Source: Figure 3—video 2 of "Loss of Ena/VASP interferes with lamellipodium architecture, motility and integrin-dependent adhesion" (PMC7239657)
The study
The authors use CRISPR/Cas9 to remove the three Ena/VASP family members (Evl, VASP and Mena), which are actin polymerases, from mouse cell lines, and test what these proteins do in cell protrusion, migration and adhesion.

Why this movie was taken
It follows microspikes, the actin filament bundles embedded in the sheet-like lamellipodium, in living cells. Three panels, one genotype each: left, wild-type B16-F1 mouse melanoma cells; middle, EVM-KO, B16-F1 cells lacking Evl, VASP and Mena; right, labelled "VASP rescue", EVM-KO cells also transfected with mCherry-VASP. All cells transiently express EGFP-fascin, shown in greyscale; fascin crosslinks actin and is a known constituent of microspikes. The mCherry signal does not appear to be shown separately. Cells migrate on laminin and were filmed by epifluorescence with a 40x objective, one frame every 10 s for 10 min. The clock is min:s. Scale bar 15 µm.

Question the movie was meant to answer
How is fascin distributed in migrating cells over time, and does this depend on Ena/VASP proteins?

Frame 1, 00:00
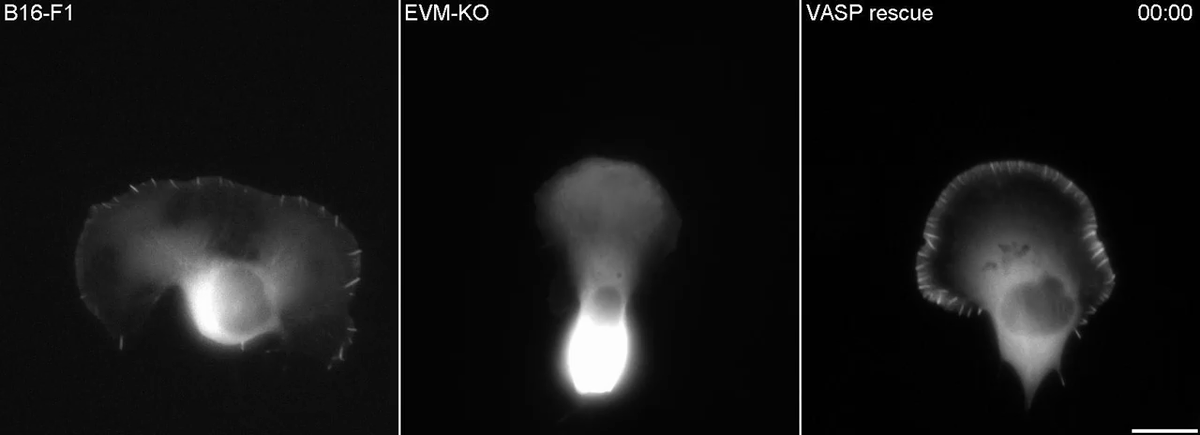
A migrating B16-F1 melanoma cell pushes its front forward with a lamellipodium, a thin sheet of actin that is known from other work to be branched by Arp2/3 complex and to grow against the membrane. Microspikes are parallel filament bundles embedded in that sheet, and fascin crosslinks their filaments. Ena/VASP proteins gather at growing barbed ends, where they speed elongation and probably hold neighbouring filaments together long enough for fascin to bundle them. The experiment asks whether fascin still finds such bundles without them.

All three cells are already polarised, each with a broad front and a trailing cell body. The wild-type cell concentrates EGFP-fascin at its edge in short, separated microspikes roughly perpendicular to the margin, well above the soluble pool in the lamella, although its thick cell body outshines them. The EVM-KO cell still spreads a front, so a protrusion can exist without Ena/VASP, but its fascin is diffuse there and no clear spikes reach the margin. Its glaring rear is probably soluble fascin in a thick cell body, since epifluorescence sums signal through depth, rather than bundled actin. The VASP-rescued cell lines its edge with microspikes, somewhat more densely than the wild type, perhaps because VASP is overexpressed. One cell per genotype cannot settle that.

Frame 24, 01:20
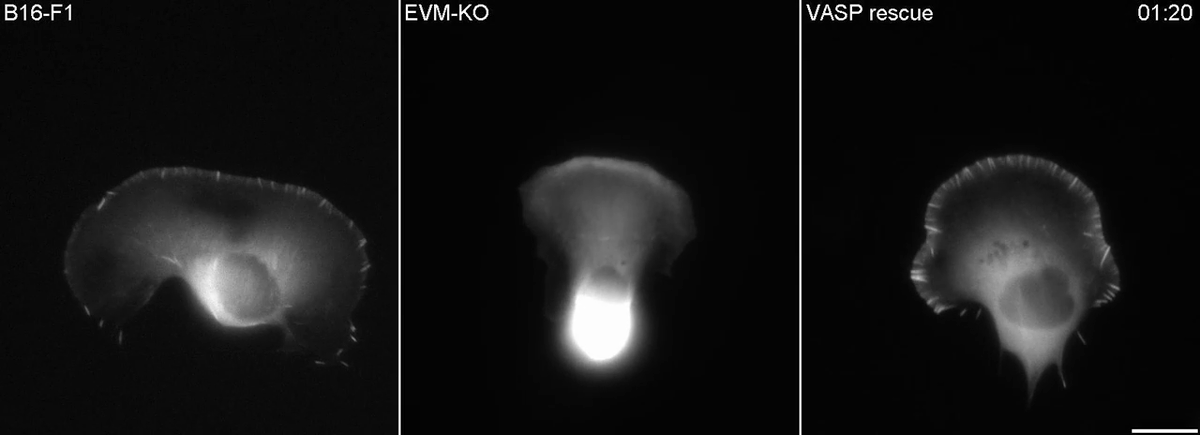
The EVM-KO cell lets go at the back while its front spreads sideways. Its squared-off rear has become tapered by 00:30, as if adhesions had released, and then rounds up as it is drawn some 7 µm forward, with the nucleus following by about 4 µm. Actomyosin contraction probably powers this, though myosin is not labelled. The leading margin hardly advances at its centre, but the lamellipodium broadens by about a fifth, from 33 to 40 µm.

EGFP-fascin now builds up along that margin as a smooth, continuous band without resolvable spikes. Fascin therefore can be enriched at the front without Ena/VASP, but it is not gathered into discrete bundles here. It may bind loosely in a denser actin network, or the edge may simply be thicker, as in a ruffle.

The wild-type front advances about 2–3 µm and keeps separate microspikes at its edge, so bundling continues as the sheet grows. At the same cell's trailing corner the sheet pulls in, and a few fascin bundles begin to stand apart from it. The VASP-rescued cell gains about 1–2 µm and stays spike-lined, with fascin-rich bundles crowding at its indented flanks, while its tails remain anchored.

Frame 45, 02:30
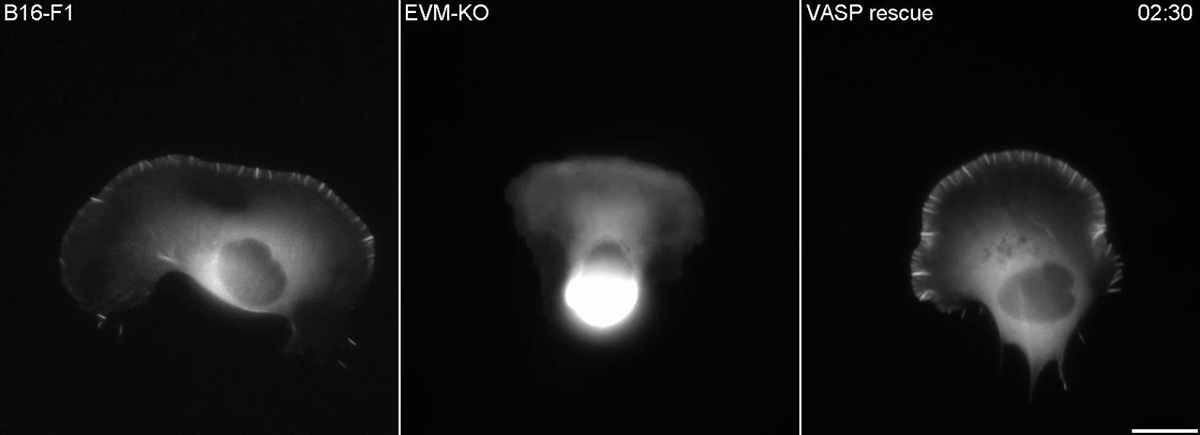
The EVM-KO cell keeps hauling its rear forward while its front spreads sideways. The rear comes up about 7 µm, faster in the first half-minute than later, and the cell body shortens and widens by about 2 µm as more of the nucleus emerges ahead of the saturated region. The front's centre barely advances but the lamellipodium widens by about a tenth, so the cell is compacting. Contraction with rear release remains the likely cause.

The knockout's fascin band does not last. It stays strong until about 02:00, then drifts behind the edge and fades into a patchy zone without spikes. That favours a transient thickening or ruffle carried rearward over stable fascin recruitment.

The wild-type cell advances its front about 2–3 µm with discrete microspikes still at the margin, as its body moves with it. At its trailing corner the sheet withdraws and leaves two fascin bundles isolated outside the cell's visible edge, so bundles can outlast the lamella around them. The VASP-rescued cell gains only about 1 µm yet stays densely spiked. On one flank its bundles tilt and gather into a bright group at the notch, while the sheet behind them dims and leaves others standing apart. Fascin bundling therefore does not simply track protrusion speed, and Ena/VASP probably provides the filament arrays that fascin stabilises.

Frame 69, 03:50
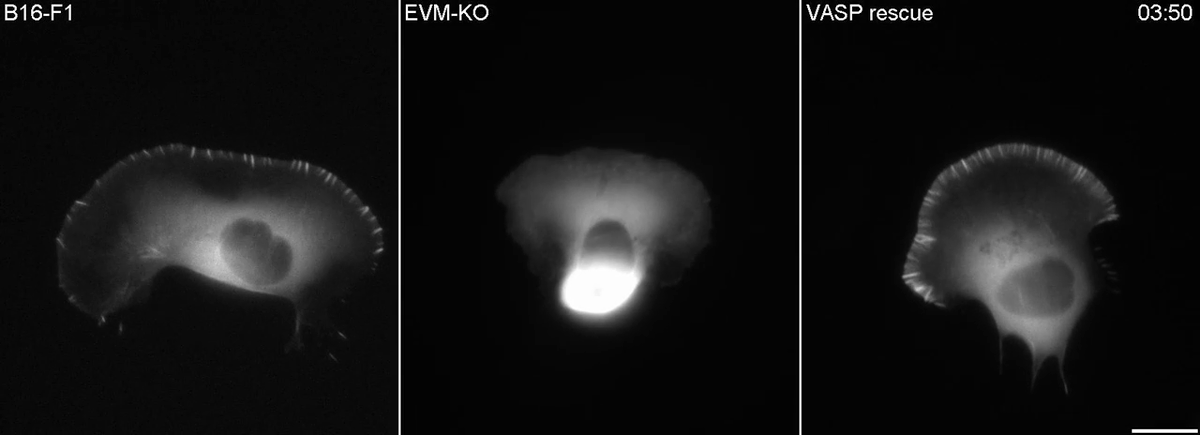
The EVM-KO cell now pushes its front forward without forming microspikes. Its margin gains about 2 µm at the centre and widens by nearly a tenth, while the remnant of the earlier fascin band merges into diffuse signal by about 03:00. Lamellipodial growth can therefore proceed without Ena/VASP, probably through Arp2/3-driven branching, but fascin still forms no resolvable bundles. The rear follows by 3–4 µm, more slowly than before, while the front of the nucleus shifts about 5 µm, more than either margin, and emerges further from the saturated region. The nucleus is probably being moved forward within the cell as the thick body flattens into the lamella.

The VASP-rescued cell reshapes its sides. One flank withdraws, leaving a row of fascin-positive streaks outside the cell that dim over the interval, probably retraction fibres or bundles still held by adhesions. The lobe ahead extends about 3 µm sideways, deepening the notch between them, with dense microspikes along its rim. At the rear the middle of three tails draws in by 2–3 µm, while the outer two hold.

The wild-type cell advances about 2 µm with discrete microspikes, and its nucleus becomes more notched. Its trailing corner thins toward a tail, and two isolated fascin bundles persist outside it. The wild-type and knockout fronts gain similar ground here, so slow protrusion alone does not explain the missing bundles.

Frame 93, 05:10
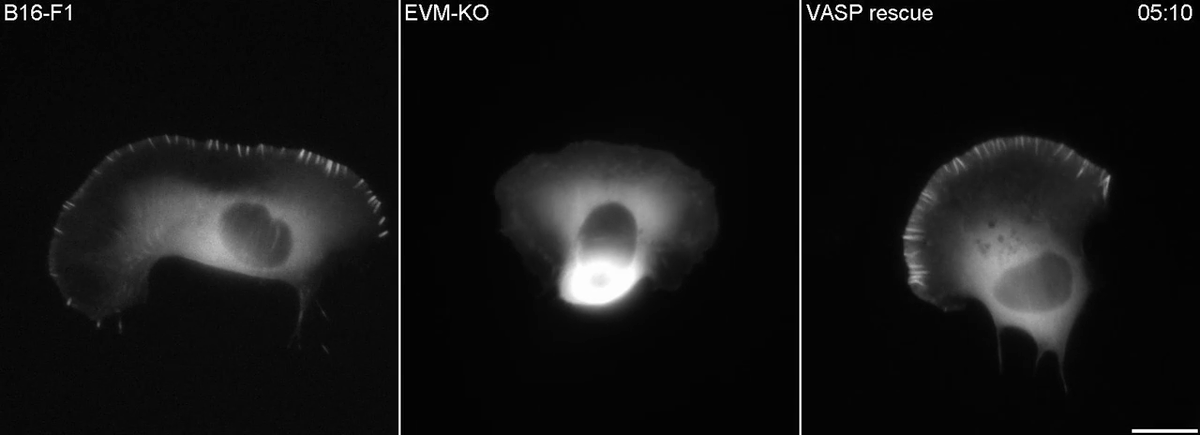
The VASP-rescued cell remodels its edge while keeping fascin in bundles. On one flank the indentation fills in and the margin becomes a smooth, spike-lined arc. On the opposite side the lobe's pointed corner draws back toward the front by several micrometres, undoing much of its earlier extension. Bright fascin bundles collect at this corner, some nearly parallel to the edge, perhaps because spikes were swept together as protrusion failed there. The streaks left outside that flank disappear. At the rear the middle tail draws in steadily by 4–5 µm while the outer two stay anchored, so tension is probably passing to them.

The EVM-KO cell gains about 1.5 µm at its front, but its lamellipodium hardly widens and still forms no resolvable microspikes. The rear follows by about 2 µm, while the leading side of the nucleus moves about 4 µm, so more of it shows ahead of the shrinking saturated zone. This supports continued flattening of the thick body with the nucleus moving forward inside it.

The wild-type cell advances about 2 µm with separate microspikes, including a brighter group along one shoulder. Fascin bundling thus persists through edge growth and reshaping where VASP is present, but growth alone does not induce it in the knockout.

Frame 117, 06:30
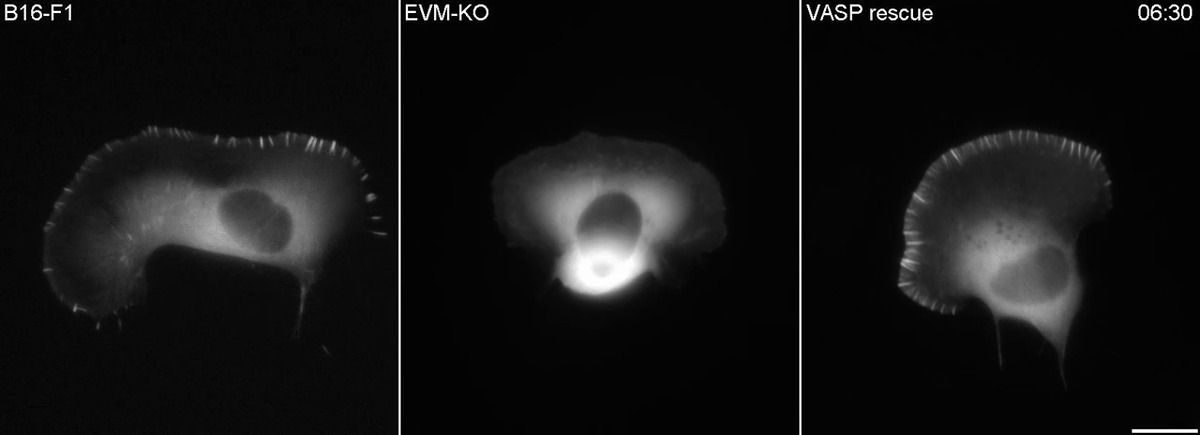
The VASP-rescued cell restarts protrusion at the corner that had been retracting. By 05:50 a faint sheet emerges beside and behind the bright bundles there, and by 06:30 the corner is a rounded arc whose spikes stand more nearly perpendicular to the edge. Renewed lamellipodial growth probably separates and reorients bundles that had been swept together. At the rear, the middle of three tails continues its gradual retreat and thins to a faint remnant, while the outer two hold. Its slow drawing-in suggests that its adhesion slips or weakens rather than snapping.

The wild-type cell pushes one shoulder forward about 3 µm with separate microspikes, while its adjacent flank pulls in and leaves fascin-positive streaks at or beyond the dim margin. These bundles outlast local protrusion, perhaps held by adhesions. One bundle stranded earlier near the tail has not moved during this interval, which fits anchorage to the substrate.

The EVM-KO cell gains roughly 2 µm at its front and widens by about 4–5%, again without clear microspikes. A small point forms at its margin but carries no bright fascin bundle. Its rear advances nearly 3 µm and its sides draw into pointed corners, consistent with contraction against remaining attachments.

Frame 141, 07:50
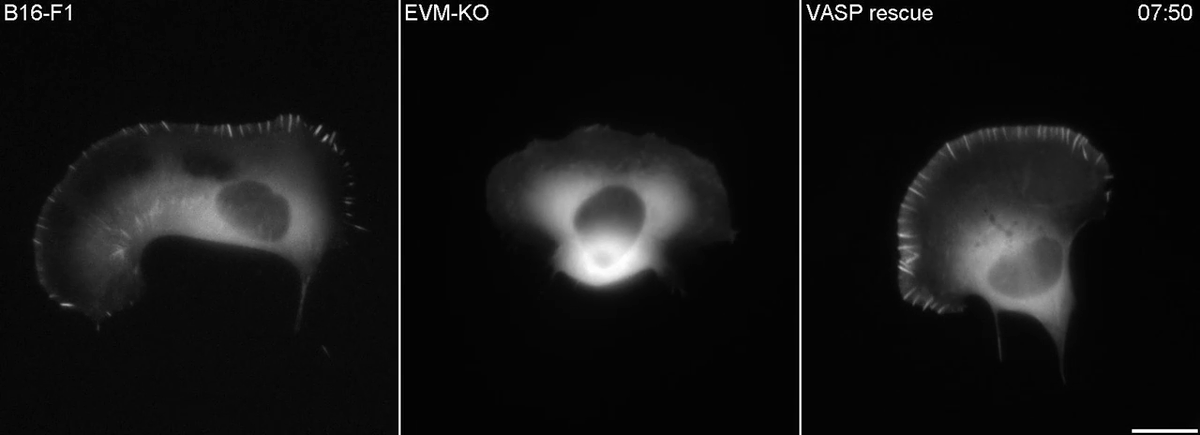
The wild-type cell turns its protrusion toward one shoulder while bundling continues. That shoulder advances roughly 4 µm with discrete microspikes at its rim, while the adjoining flank withdraws by a similar distance and keeps short fascin-positive bundles at its dim margin. Fine fascin streaks also become clearer in the lamella beside the concave rear. They may be bundles carried inward from the edge or contractile fibres, and focus could contribute.

The EVM-KO cell gains about 2 µm at its front and widens by about 6%, and its margin becomes scalloped, with small points that carry faint fascin spots from about 07:00. A short, faint oblique streak appears at the apex by 07:50, lying closer to the line of the margin than to the direction of protrusion. It may be a fold or a weak bundle, but no array of microspikes forms. Uneven protrusion therefore does not restore normal bundling. The rear follows by about 2 µm, trailing thin remnants from its corners.

The VASP-rescued cell continues to round out its renewed corner. One bundle there brightens around 07:20, then fades, so individual bundles turn over while the spiked edge persists. Both remaining tails stay anchored.

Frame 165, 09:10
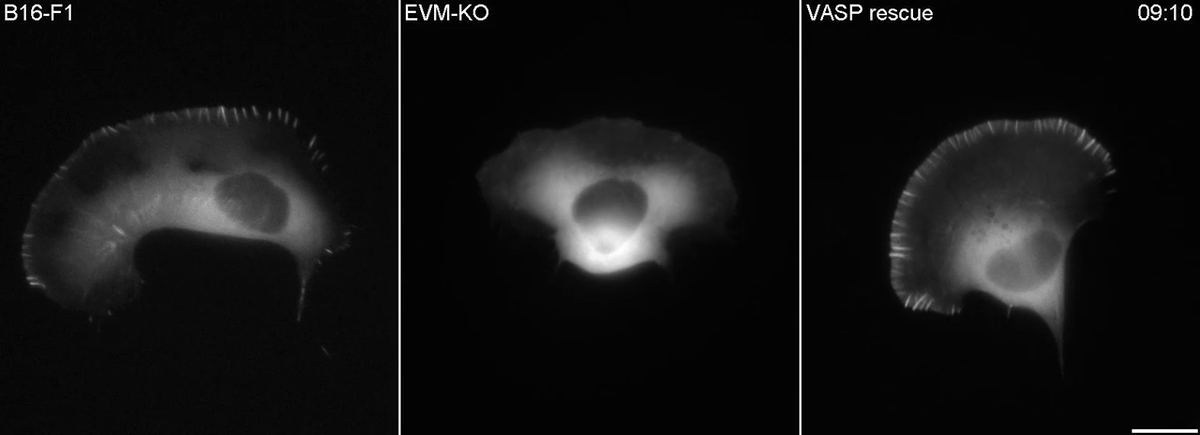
The VASP-rescued cell frees one of its two remaining tails. The tip of the thinner tail begins to slip after about 08:00, then recoils between 08:30 and 08:50, bending as it shortens to about a third of its length. By 09:10 only a short stub remains. Such sudden, slack recoil suggests that a tip adhesion under tension let go. The other tail narrows and its tip slides in by about 2 µm, probably now bearing more of the load. The front gains about 1–2 µm and keeps its dense microspikes, while the sheet below the corner dims and leaves single bundles outside it.

The wild-type cell abandons the shoulder it had been extending. From about 08:00 the sheet beside the nucleus empties of signal and pulls back by several micrometres, leaving a row of fascin bundles beyond its visible edge, while the flank below draws to a point. The leading edge on the opposite side gains roughly 2–3 µm with discrete microspikes. Bundles again persist where protrusion has failed.

The EVM-KO cell gains about 1–1.5 µm at its front and widens by about 5%. Its margin becomes smoother. The faint apical streak slides several micrometres sideways along the margin, shrinks to a spot and is gone by 09:10, favouring a transient fold or weak bundle over a stable microspike. Its rear advances nearly 3 µm between still-pointed corners.

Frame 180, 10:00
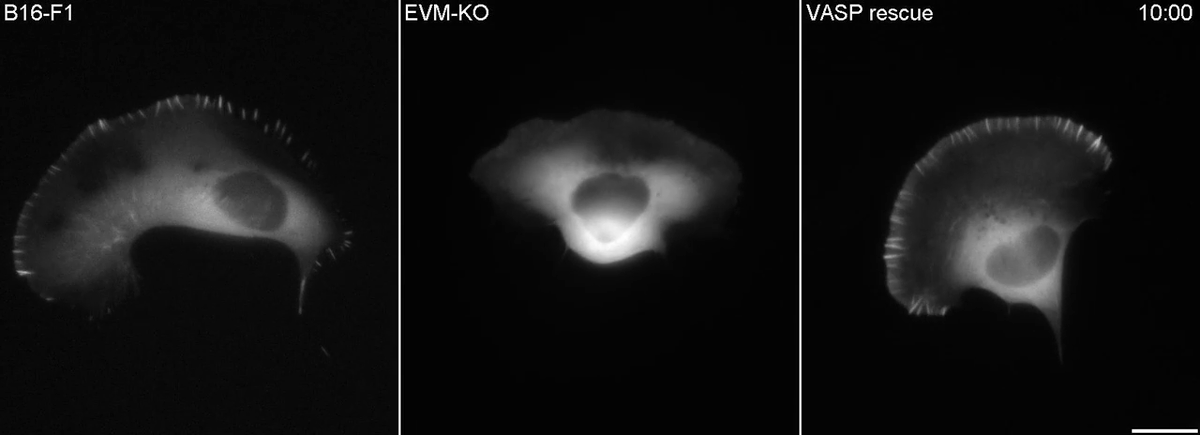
The EVM-KO cell ends as it began, protruding without microspikes. Its front gains about 1.5–2 µm and its rear slightly over 2 µm, while the nucleus shortens by 1–2 µm and its leading side flattens and notches. Rear contraction is probably pressing the nucleus forward against the cytoskeleton ahead, although this could also be a change in its height. EGFP-fascin stays diffuse at the margin.

The wild-type cell advances its leading arc by about 2–3 µm with discrete microspikes. On the shoulder facing the nucleus the lamella keeps dimming and drawing back, so the row of separate fascin bundles beyond its visible edge lengthens, with almost no signal between them. Bundles there again outlast the surrounding sheet.

The VASP-rescued cell gains under 1 µm at its front and about 1 µm along one side, and keeps its dense spikes. At one corner the sheet behind the spikes dims and the bundles gather into a brighter cluster, much as they did when this corner retracted earlier. Its last long tail draws in by a few micrometres, gradually rather than by sudden recoil.

Through ten minutes, fascin formed lasting edge bundles only in the cells with Ena/VASP. VASP alone sufficed in this rescued cell, consistent with Ena/VASP building the arrays fascin crosslinks, though each genotype is one cell.

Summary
The lamellipodium pushes the front forward, microspikes are filament bundles embedded in it, and fascin crosslinks those bundles. Ena/VASP proteins probably elongate and cluster the filaments that fascin then bundles. From 00:00 to 10:00 the wild-type cell keeps separate fascin-rich microspikes along its advancing edge, gaining roughly 19 µm. Its trailing corner withdraws by 02:30, one flank pulls in from about 05:10, and the shoulder it then extends is abandoned from about 08:00. Each time, fascin bundles are left at or beyond the withdrawing edge.

The EVM-KO cell also protrudes, gaining about 11 µm, but its fascin stays largely diffuse. A smooth fascin band builds at its margin by 01:20, drifts inward after 02:00 and is gone by about 03:00. A faint apical streak at 07:50 slides along the margin and vanishes by 09:10. The cell hauls its rear forward about 30 µm, fastest early, while its front widens from about 33 to 61 µm.

The VASP-rescued cell gains about 10 µm and stays densely spiked. One corner retracts by 05:10 and resumes protrusion by 06:30. Its middle tail draws in gradually to a faint remnant by 06:30, whereas a second recoils between 08:30 and 08:50, leaving a stub.

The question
Fascin concentrates in discrete edge microspikes, over a soluble pool, in the wild-type and VASP-rescued cells at 00:00, 02:30, 05:10, 07:50 and 10:00. Fascin signal varies along the front edge by roughly 22–36% in the wild type and 14–20% in the rescued cell, but only 4–7% in the EVM-KO cell, where fascin is diffuse apart from the brief band and weak streak. Fascin's gathering into lasting bundles therefore appears to depend on Ena/VASP, and VASP alone restores it here. Later work likewise describes Ena/VASP-deficient B16-F1 cells as virtually lacking microspikes [PMC10047565]. Protrusion does not need Ena/VASP, although the wild-type front travels nearly twice as far. The rescued front is no faster than the knockout's, so bundling and speed are separable in these cells.

The movie answers clearly for these cells but only partly in general: there is one cell per genotype, and epifluorescence haze could hide faint bundles. Without an actin label, it cannot tell missing bundles from bundles lacking fascin. The study's companion LifeAct movie favours missing bundles, since the knockout cell there shows no microspike array in its actin either.

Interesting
1. Fascin bundles outlast the wild-type lamella. One left outside the trailing corner by 02:30 shifts about 4–5 µm, then stays still from about 04:00 to 10:00, and a row stands beyond the shoulder by 09:10. Adhesions may hold them, or a very thin sheet may remain around them. Persistence is fairly sure, the cause is not. Image fascin with actin, membrane and paxillin, and photobleach fascin to compare turnover in advancing and retracting bundles.

2. The EVM-KO cell gathers fascin in a smooth band around 01:20 without spikes. Fascin may bind unbundled actin, or a ruffle may thicken the edge. I am unsure, and favour a ruffle. Use TIRF with a volume marker, and compare a bundling-deficient fascin.

3. The EVM-KO cell shortens from about 55 to 35 µm as it widens, and its nucleus moves forward faster than either margin from about 02:30 to 05:10, ending flattened at the front. Rear contraction may drive both. The shape change is clear; its link to Ena/VASP loss is speculative, since the cell may simply have begun elongated. Track many cells per genotype, with myosin inhibition and three-dimensional nuclear imaging.

